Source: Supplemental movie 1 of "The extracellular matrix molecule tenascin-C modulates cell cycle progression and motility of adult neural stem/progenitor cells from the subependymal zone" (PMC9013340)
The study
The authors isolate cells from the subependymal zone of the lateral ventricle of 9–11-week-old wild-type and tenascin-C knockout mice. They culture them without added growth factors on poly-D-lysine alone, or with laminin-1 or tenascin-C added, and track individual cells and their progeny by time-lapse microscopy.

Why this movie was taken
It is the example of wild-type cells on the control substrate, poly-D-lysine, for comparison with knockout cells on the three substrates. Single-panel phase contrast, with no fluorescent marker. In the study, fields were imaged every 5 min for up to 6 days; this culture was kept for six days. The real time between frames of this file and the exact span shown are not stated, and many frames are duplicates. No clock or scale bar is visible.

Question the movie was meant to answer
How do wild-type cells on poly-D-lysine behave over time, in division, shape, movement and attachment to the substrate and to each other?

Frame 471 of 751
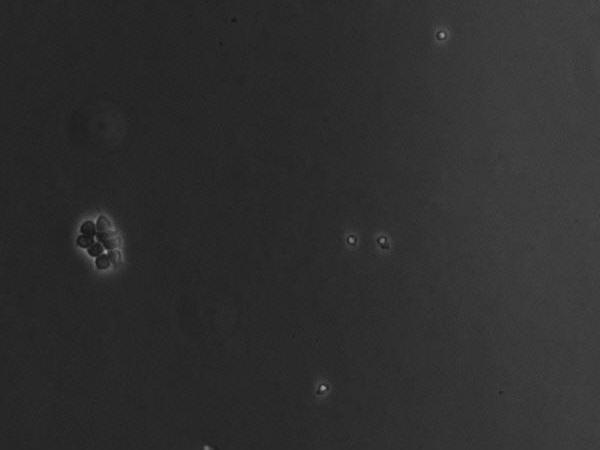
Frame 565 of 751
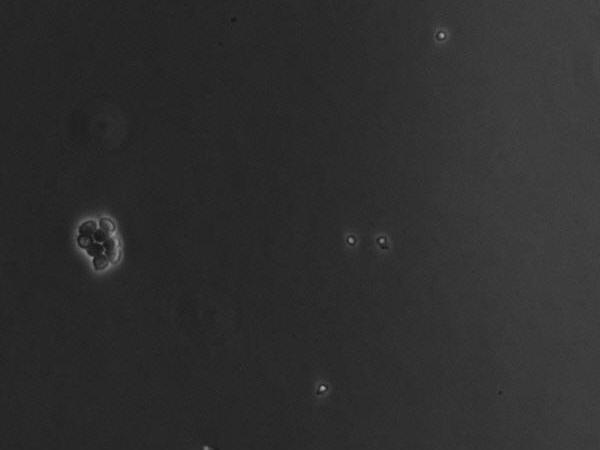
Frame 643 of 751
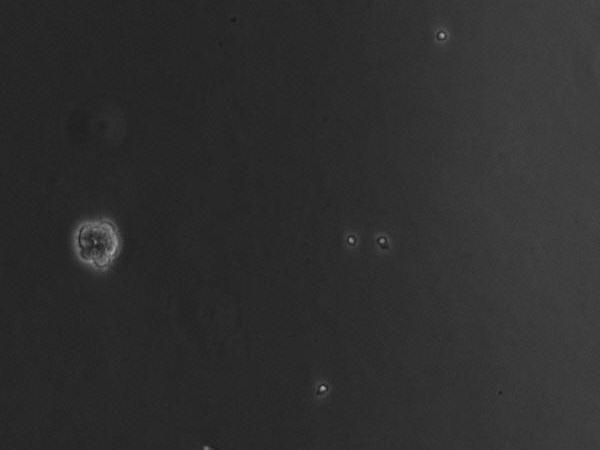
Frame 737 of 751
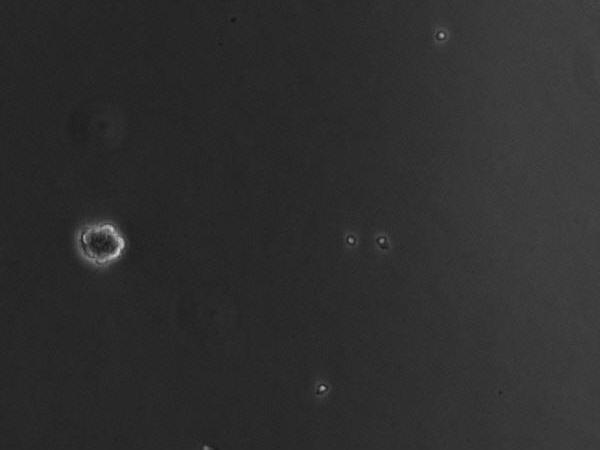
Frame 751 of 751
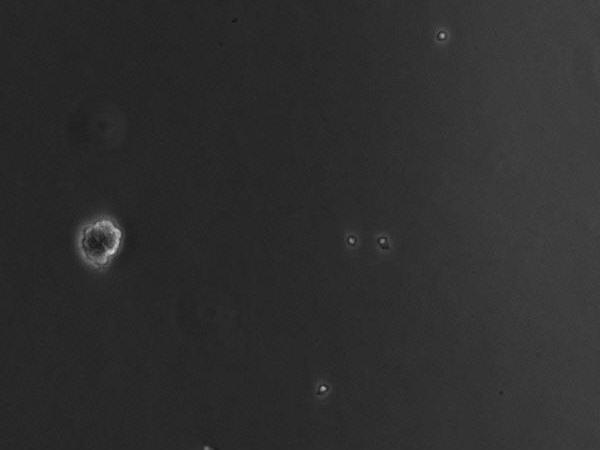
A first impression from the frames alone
Fast switch from adherent cluster to rounded aggregate coincides with the expected fourth mitotic round. Frames: single cells are still readable at 579. Between 601 and 643 the clone changes from dark and flat to bright-rimmed and thick, with large rounded bodies at 622, and it never flattens again. Earlier rounds were about 140-170 frames apart, so a fourth round would fall near this change. Knowledge: mitotic cells disassemble focal adhesions and raise cortical tension. Inference: several cells rounding close together might release enough substrate hold for cell-cell adhesion to win, so division itself could trigger irreversible compaction. Earlier rounds were followed by respreading, so clone size or contact state would also have to matter. No mitosis can be confirmed here.

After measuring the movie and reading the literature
Neural stem-cell clone rounds up while dividing
In one clone, about eight flat mouse neural stem cells turned into a thick, round ball near the time a fourth round of division was due, and unlike after the three earlier rounds it did not flatten again; whether division caused this is untested.

Causation cannot be tested here: there is one wild-type clone, no DNA marker and no perturbation. What follows is a confirmed coincidence.

Adherent cells let go of the substrate to divide, round up and normally spread again. Could this tip a tight clone into a sphere for good?

The shape change is real. The clone loses processes and brightens slowly from about frame 470, then changes fast: a fit breaks at frames 600 and 644, the dark signal of flat cells disappears with a best step at 608, area shrinks and the outline rounds. Immobile debris keeps its sharpness and drift is below one pixel. The right flank thickens first, then the left; partial rebounds at 633 and 657 do not last.

A fourth round was due and some of it probably happened. Rounds 1 to 3 fall near frames 139, 280 and 427-449, each with a burst of frame-to-frame change. After a quiet stretch the activity rises weakly at 581-593 (whole window not significant) and clearly at 613-627. There are three division candidates among about eight cells: one fairly clear, a rounded body at 621 followed by two bodies at 623, and two weaker, at 587-591 and 615. Overlap prevents a count, so the first reader's caution stands.

Three of three earlier rounds brightened the clone briefly and reversed; the fourth window did not. In a Tnc-/- clone on tenascin-C, several contacting cells divide, pile up at about 401-419, then flatten by 425-431. Rounding in contact is therefore not sufficient there, although genotype and substrate differ. The other two knockout clones spread apart and test little.

Several measurements speak against division as trigger. Process loss and brightening began long before. After the first candidates the clone did not compact and its left half became darker. Activity was slightly below baseline at 601-611, just as compaction began; the clear burst followed. The activity index also rises at 701-729 with no assigned division. Partial adhesion loss can itself round interphase cells, so cause may run the other way. I put some fourth-round division at about 75% and a mitotic contribution to compaction at about 30%.

The paper already says this clone forms a sphere because cell adhesion exceeds substrate attachment, and that lineages are synchronous. Mitotic loss of matrix adhesion is well known; an unopened abstract reports stronger adhesion to neighbours in mitosis. What is left as new is one clone's timing. Figs 1 and 4-7 were not opened.

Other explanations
(a) Gradual adhesion threshold from clone size and contact, mitosis only coinciding. For: trend from about 470, caption of the movie, Fig. 2 clustering. Against: sharp break at 600-644. About 45% as the main account.
(b) Mitotic contribution to the last step. For: timing, 621-623 event, known mitotic loss of matrix adhesion. Against: points i-iv above. About 30%.
(c) Reverse: partial substrate release rounds interphase cells (PMC10165398), so round bodies at 605-623 need not be mitotic. For: compaction starts before the clear burst. Against: 621-623 looks like round 3. About 20%.
(d) Death: one very bright small body at 637 may be a dying cell or bleb, but the clone stays coherent and active to 751. About 5%.
(e) Focus, drift or exposure: excluded by debris.

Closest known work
Nearest opened: PMC9013340 (source, opened in passages) reports this same sphere and the adhesion explanation; left as new is only its timing against a probable fourth round in one clone.
PMC10165398 (opened, passages): partial adhesion loss rounds interphase cells, while mitotic cells keep adhesions that guide respreading; fits rounds 1-3 and rival (c); single HeLa cells, not clones.
PMC9106588 (opened, passages): CDK1-cyclin B1 drives focal-adhesion disassembly and rounding at mitotic entry; single-cell mechanism.
PMC3367915 (opened, passages): neurosphere aggregation and adhesion force; no division timing.
PMC6137025 (opened, passages): ovarian cancer clusters detach collectively into spheroids; no mitosis passage returned.
Not opened, abstracts only: PMC10104879 (in mitosis integrins reduce matrix adhesion and strengthen adhesion to neighbours; probably the closest mechanism), PMC5505699 (mitotic de-adhesion drives entosis), PMC6078350 (tracking of Tnc knockout spinal cord progenitors).

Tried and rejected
Focus, drift and exposure change: rejected. Duplicate or spliced frames: none among the decoded frames of the main movie or MOESM5. Activity index as a clean mitosis counter: rejected, because the 701-729 burst has no assigned division and the 575-599 window is not significant. Counting 8 to 16 cells: not possible because of overlap. Compaction measures in MOESM5: segmented area was unstable (946 to 2,036 px across 417-425), so that comparison rests on the images. MOESM3 and MOESM4 clones spread apart and do not test compaction in a tight eight-cell clone.

